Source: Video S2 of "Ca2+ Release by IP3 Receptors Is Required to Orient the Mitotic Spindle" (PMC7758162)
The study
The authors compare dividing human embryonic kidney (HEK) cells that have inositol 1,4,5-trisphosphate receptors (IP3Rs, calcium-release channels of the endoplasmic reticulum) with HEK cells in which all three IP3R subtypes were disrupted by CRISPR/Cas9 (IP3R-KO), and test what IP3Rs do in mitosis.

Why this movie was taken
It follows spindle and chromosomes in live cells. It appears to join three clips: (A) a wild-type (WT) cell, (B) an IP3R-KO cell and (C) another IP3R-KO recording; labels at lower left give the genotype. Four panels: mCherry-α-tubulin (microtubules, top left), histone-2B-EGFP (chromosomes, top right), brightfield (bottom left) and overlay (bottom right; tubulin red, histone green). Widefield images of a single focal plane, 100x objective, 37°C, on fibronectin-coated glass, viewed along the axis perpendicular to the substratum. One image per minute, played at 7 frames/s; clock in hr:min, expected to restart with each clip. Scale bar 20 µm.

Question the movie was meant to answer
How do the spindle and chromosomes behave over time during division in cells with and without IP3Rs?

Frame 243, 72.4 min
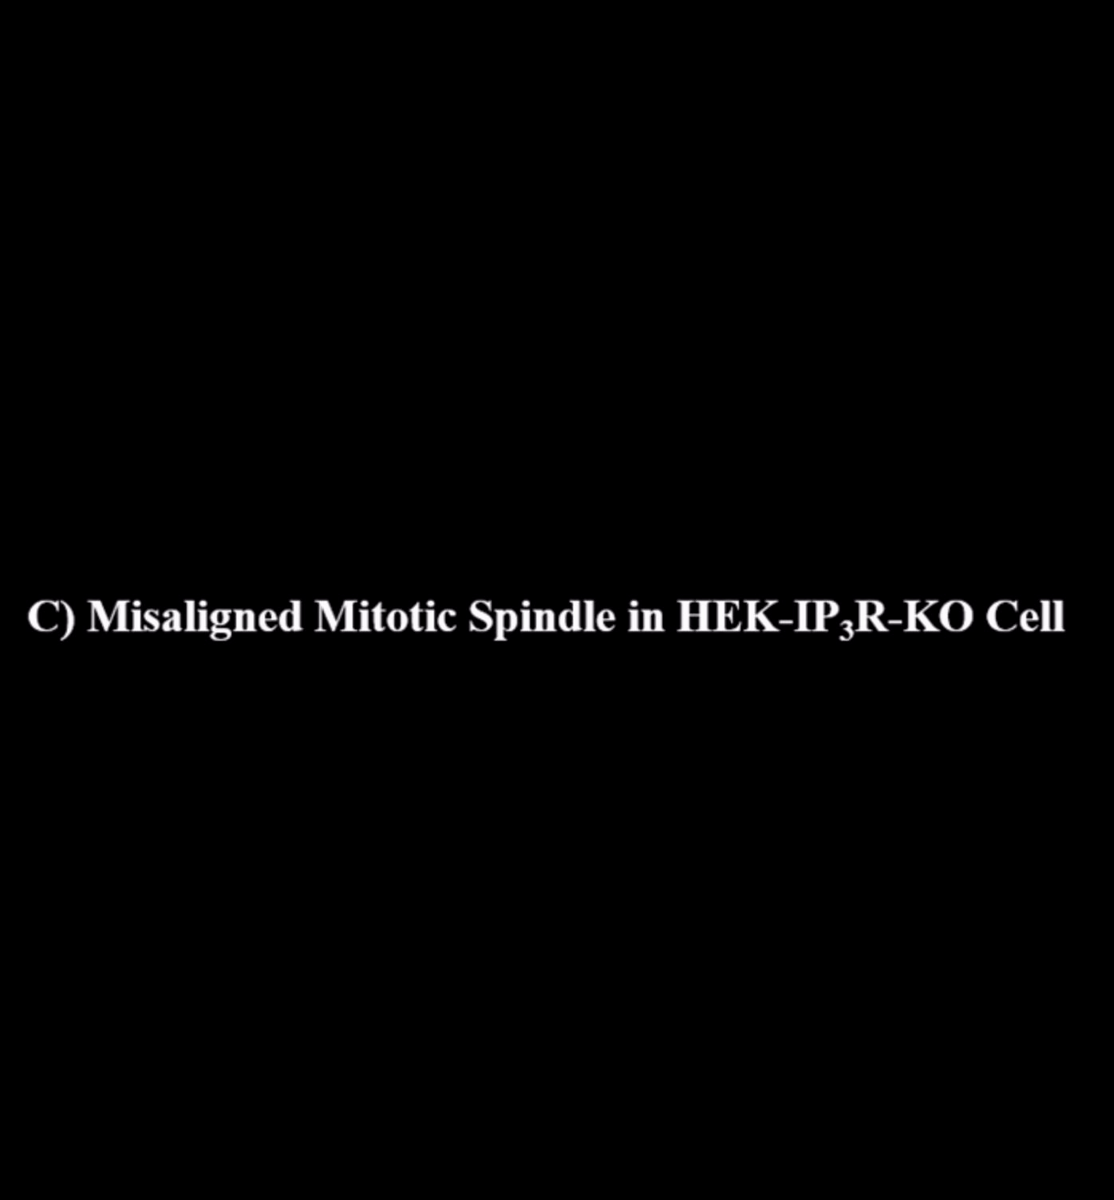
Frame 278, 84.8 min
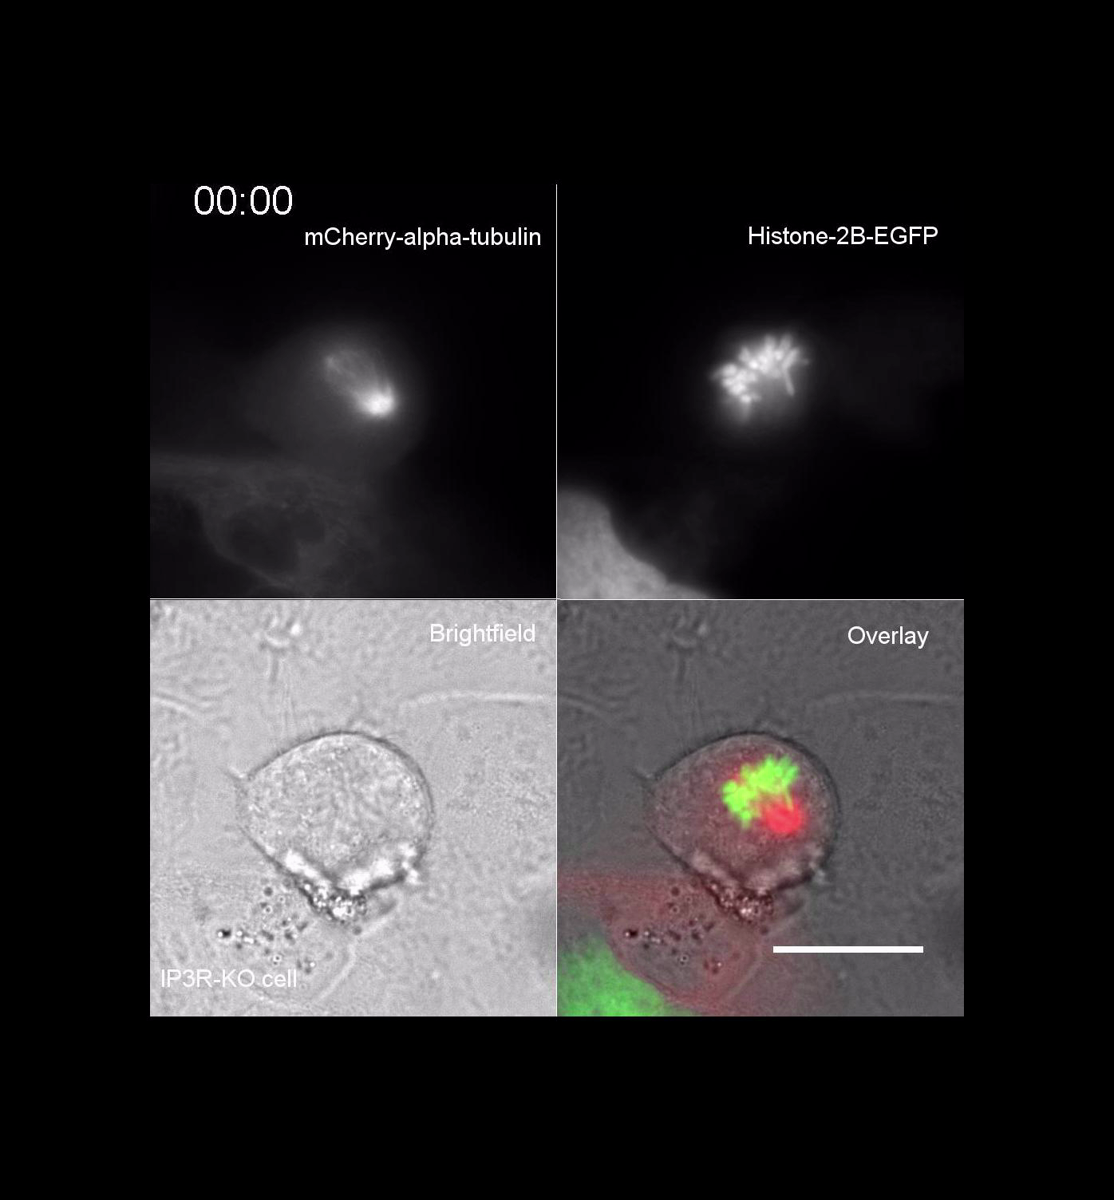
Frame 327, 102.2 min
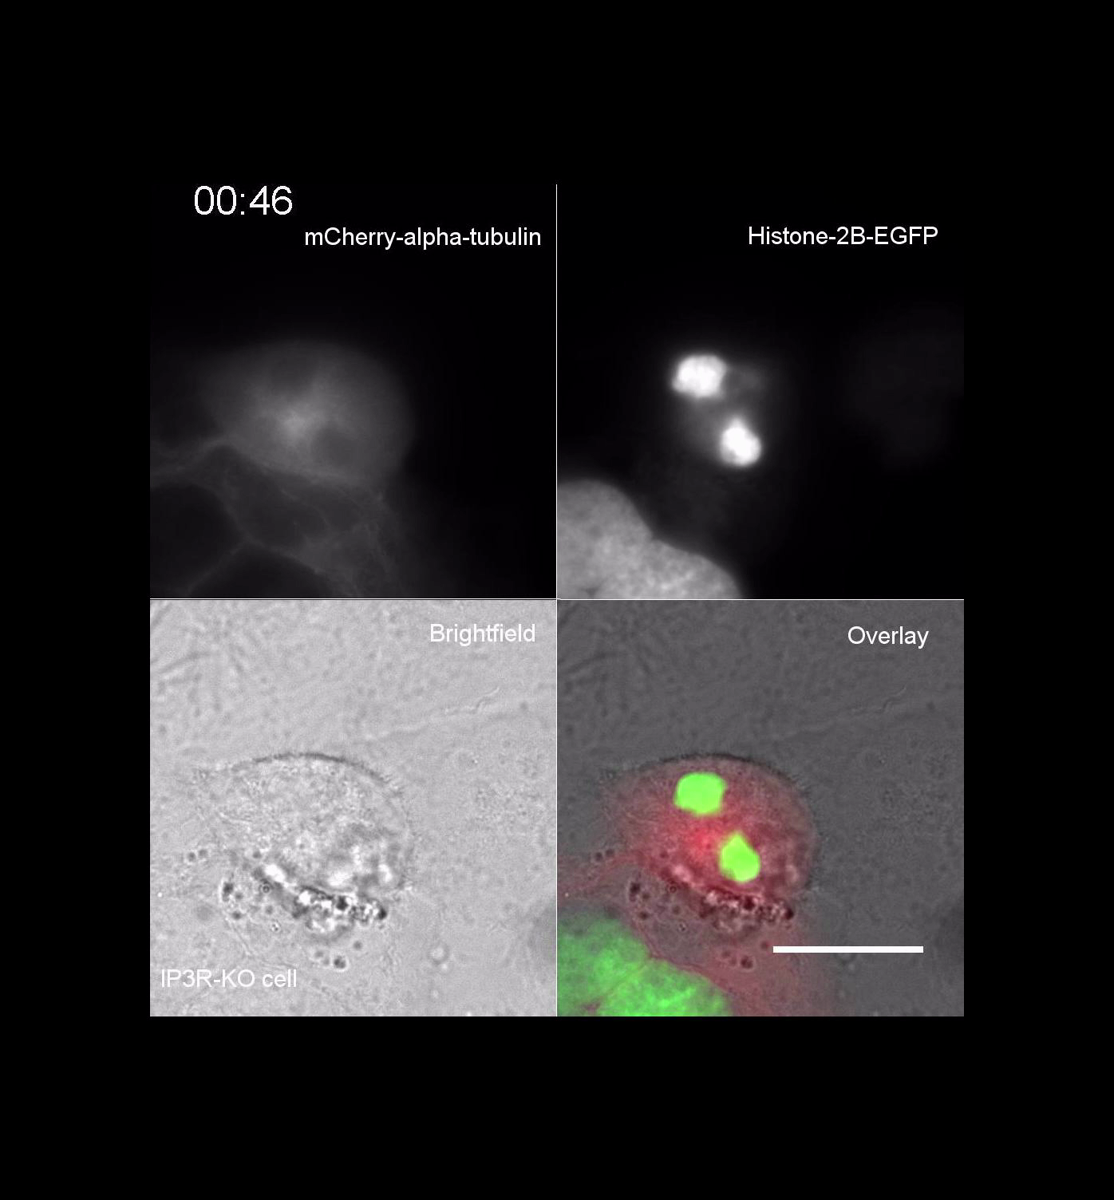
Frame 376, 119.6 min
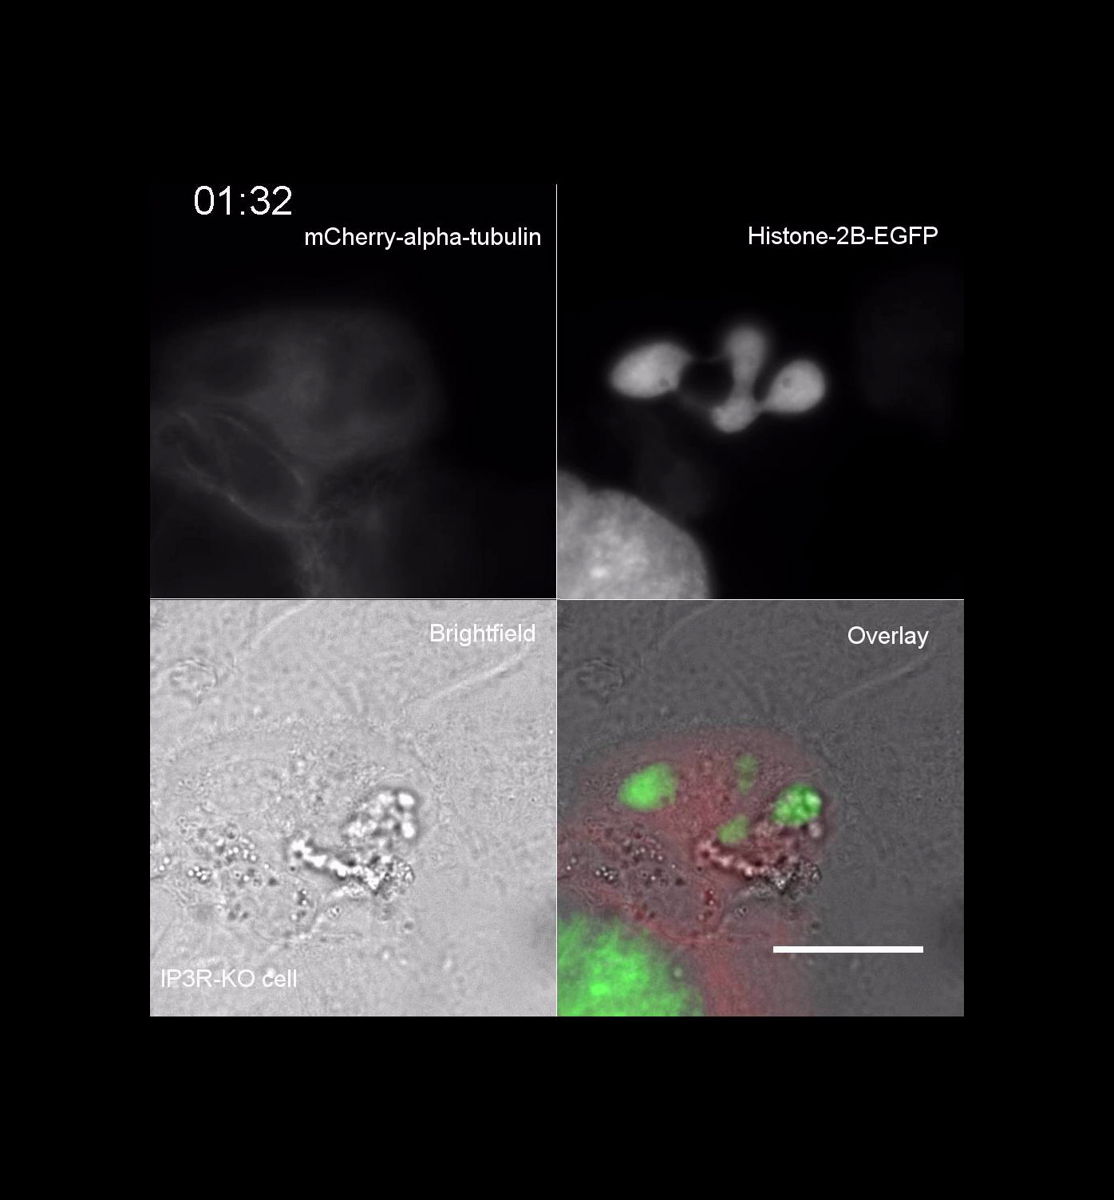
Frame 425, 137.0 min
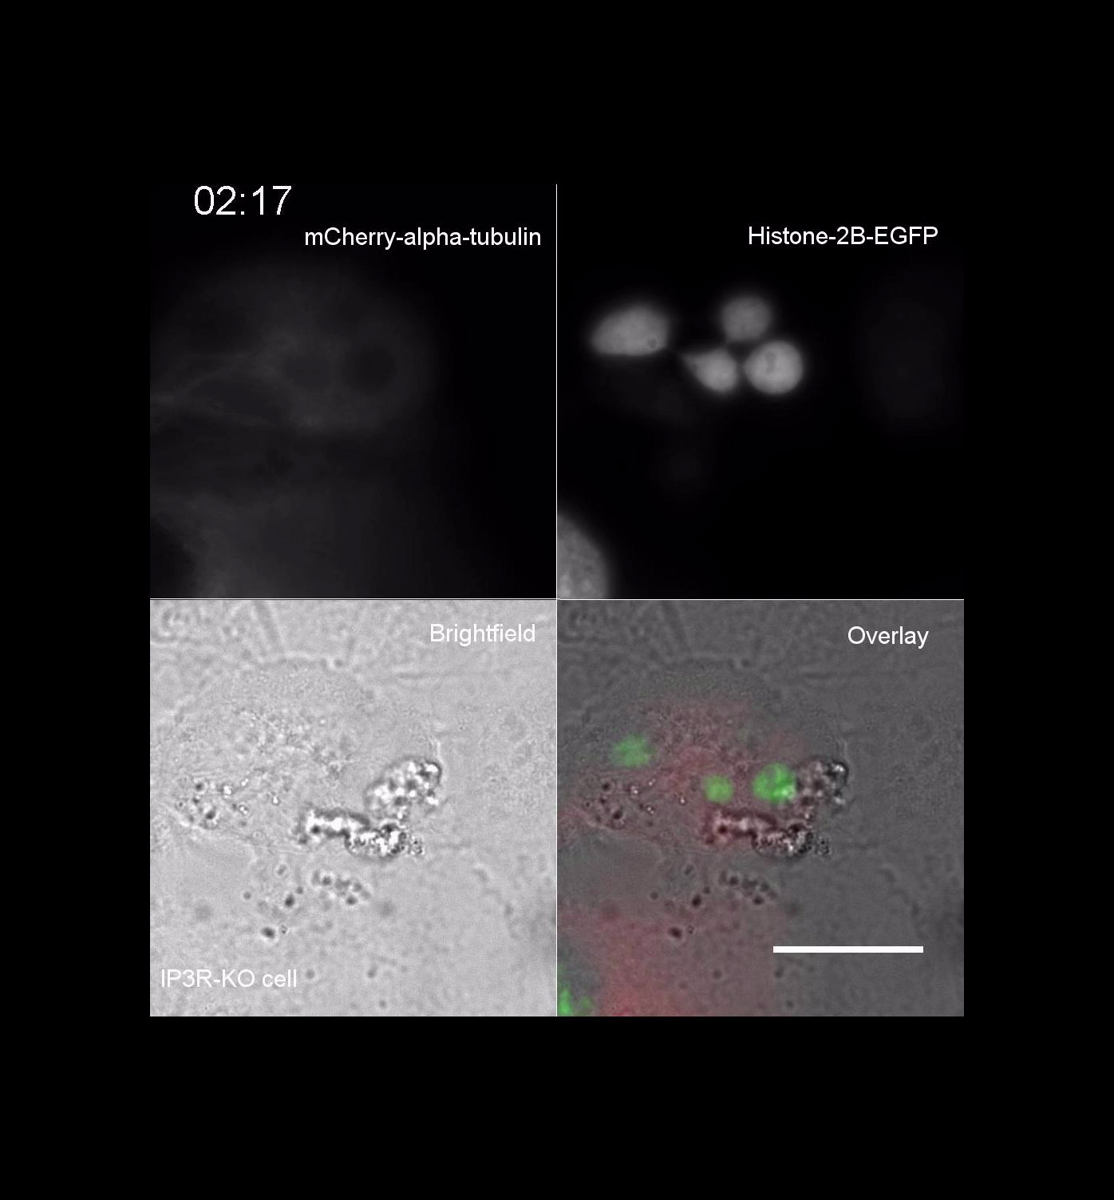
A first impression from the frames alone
A chromatin ring breaks into four bead-like nuclear bodies during early interphase. Frames: two compact lobes are joined by a faint arc at 00:54. A third and then a fourth lobe swell along the same loop by about 01:25-01:35, and the necks thin until four rounded bodies remain by about 01:56-02:17. The beads therefore come from a continuous loop, not from separate lagging chromosomes. Established knowledge: micronuclei usually form from chromosomes already separate at mitotic exit, and ring-shaped nuclei can form when chromatin encloses a spindle pole. Inference: a membrane-bound chromatin torus may bead as it swells, with envelope tension or cytoskeletal pulling pinching it at thin points, which would make multiple nuclei after segregation. This late beading is the least expected event in the movie, and nothing in the background explains it.

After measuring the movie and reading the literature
Undivided cell ends with four linked nuclear lobes
In one filmed human cell lacking a calcium-release channel, the chromosomes left mitosis without visible cell division and over about an hour and a half became four unequal rounded bodies in one cytoplasm, linked on the way by thinning threads of chromatin.

What cannot be tested comes first: this is one cell in one focal plane, without an envelope marker or any perturbation. Whether the chromatin was ever a closed ring, whether the bodies separate, and what thins their links cannot be settled here. No second KO cell could be examined: the other movie is brightfield and clip B ends too early.

The cell does end with four rounded, unequal chromatin bodies in one cytoplasm, and threads link them on the way. The first reader's account is too strong at both ends. At the start there is a C-shaped mass that splits into two compact lobes, with fainter arcs appearing later, partly because they come into focus. At the end one thread is still detectable in the last frame, and the other bodies touch. Of four links measured, two both dim and narrow between frames 373 and 398; one dims without narrowing, and one brightens before it fades. 'Lobes on links that mostly thin' is supported; 'a ring breaks into four' is not.

The cell probably did not divide. H2B is not halved after exit, while the same measure finds halves in the wild-type clip, and one tubulin outline holds all four bodies. Two cautions apply: the wild-type total itself rises after anaphase, and a stacked sister could add blurred light.

Whether chromosomes segregated is open. I first took the tubulin focus between the lobes for a retained pole. A control weakens that: the wild-type midzone lies equally midway. The focus does appear continuous with the pole from frame 304 and lies 1.7-3.4 um off the lobe axis, but the lobes part from 9 to 16 um, as segregating masses would. The authors' 'nuclear division without cytokinesis' is therefore a live reading, alongside multipolar division and slippage.

The ingredients have precedent. Slippage produces progressively deformed nuclei with microtubules at the invaginations; chromosomes bend round altered poles; toroidal nuclei are a known instability phenotype; lobulated nuclei follow faulty microtubule organisation at reassembly. The source paper shows a KO cell with clustered nuclei and counts multinucleate and multipolar cells; Figures 1 and 2 show only metaphase alignment.

IP3R loss cannot be blamed from one cell, and wild-type daughters also look lobed late. What remains new is a one-cell time course suggesting that linked nuclear lobes are still being remodelled after mitosis. Confocal stacks with a lamin marker would decide.

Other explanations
1. Tilted bipolar anaphase, failed cytokinesis, sister sets linked by bridges (authors: nuclear division). For: two lobes of similar H2B at frame 328 (51/49%, saturated) moving apart 9.2 to 16.2 um. Against: two more bodies end with about 36% of H2B; focus seems continuous with a pole and off-axis. About 0.35.
2. Multipolar anaphase with poles out of plane. For: four unequal bodies; Fig S1H about 21% multipolar in KO, about 7% in WT (by eye). Against: one pole seen here, two according to the legend. About 0.15.
3. Slippage-like exit around one pole. For: C-shaped chromatin round the focus. Against: lobe separation; only one plane. About 0.3.
4. Vertical cytokinesis with a sister above, as Video S1. For: phase-bright mass from frame 320. Against: H2B not halved, no second H2B body seen. About 0.1.
5. Focus change alone. Explains the late appearance of lobes 3 and 4, not the two necks that dim and narrow. About 0.05.
6. Phototoxicity or overexpression: untestable, could add to any.

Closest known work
Nearest opened: PMC13672370 (passages; EMBO J 2026). Mitotic slippage in RPE-1 gives deformed tetraploid nuclei, H2B live imaging shows deformation growing in early G1, and microtubules bundle at invaginations; cytokinesis failure there does not deform nuclei. Same: undivided cell, progressive deformation. Differs: induced slippage; I read no ring-to-bead change. Left as new: only the one-cell time course of linked lobes with thinning necks.
PMC12669695 (opened): Aurora A inhibition bends segregated chromosomes around NuMA-rich poles and misshapes nuclei. Differs: inhibitor; 'lobed', 'fragment', 'ring-shaped' not matched.
PMC10822581 (opened): toroidal nuclei as an instability marker in 80% of screened lines (citing Almacellas 2021, not opened). Differs: scoring tool.
PMC4350100 (opened): YB-1 knockdown, lobulated nuclei from mislocalised microtubules, improved by low nocodazole. Differs: partitioning thought correct.
PMC7158149 (abstract only): astrocyte mitoses without cytokinesis.

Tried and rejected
Component counts depend on threshold, so watershed shares and neck profiles were added. A check H2B totals cut off the top lobe from frame 394, so its fall to 600k is an artefact. 'Focus between the lobes' as proof of an aster: withdrawn, because the WT midzone passes the same test. Lobe pairs were separable only from frame 326 in that test. WT lobing not quantified: the two nuclei merge in segmentation from frame 108. Bead spacing against ring thickness not attempted (one cell, changing focus). Neck readings after 408 discarded except left-lobe4.

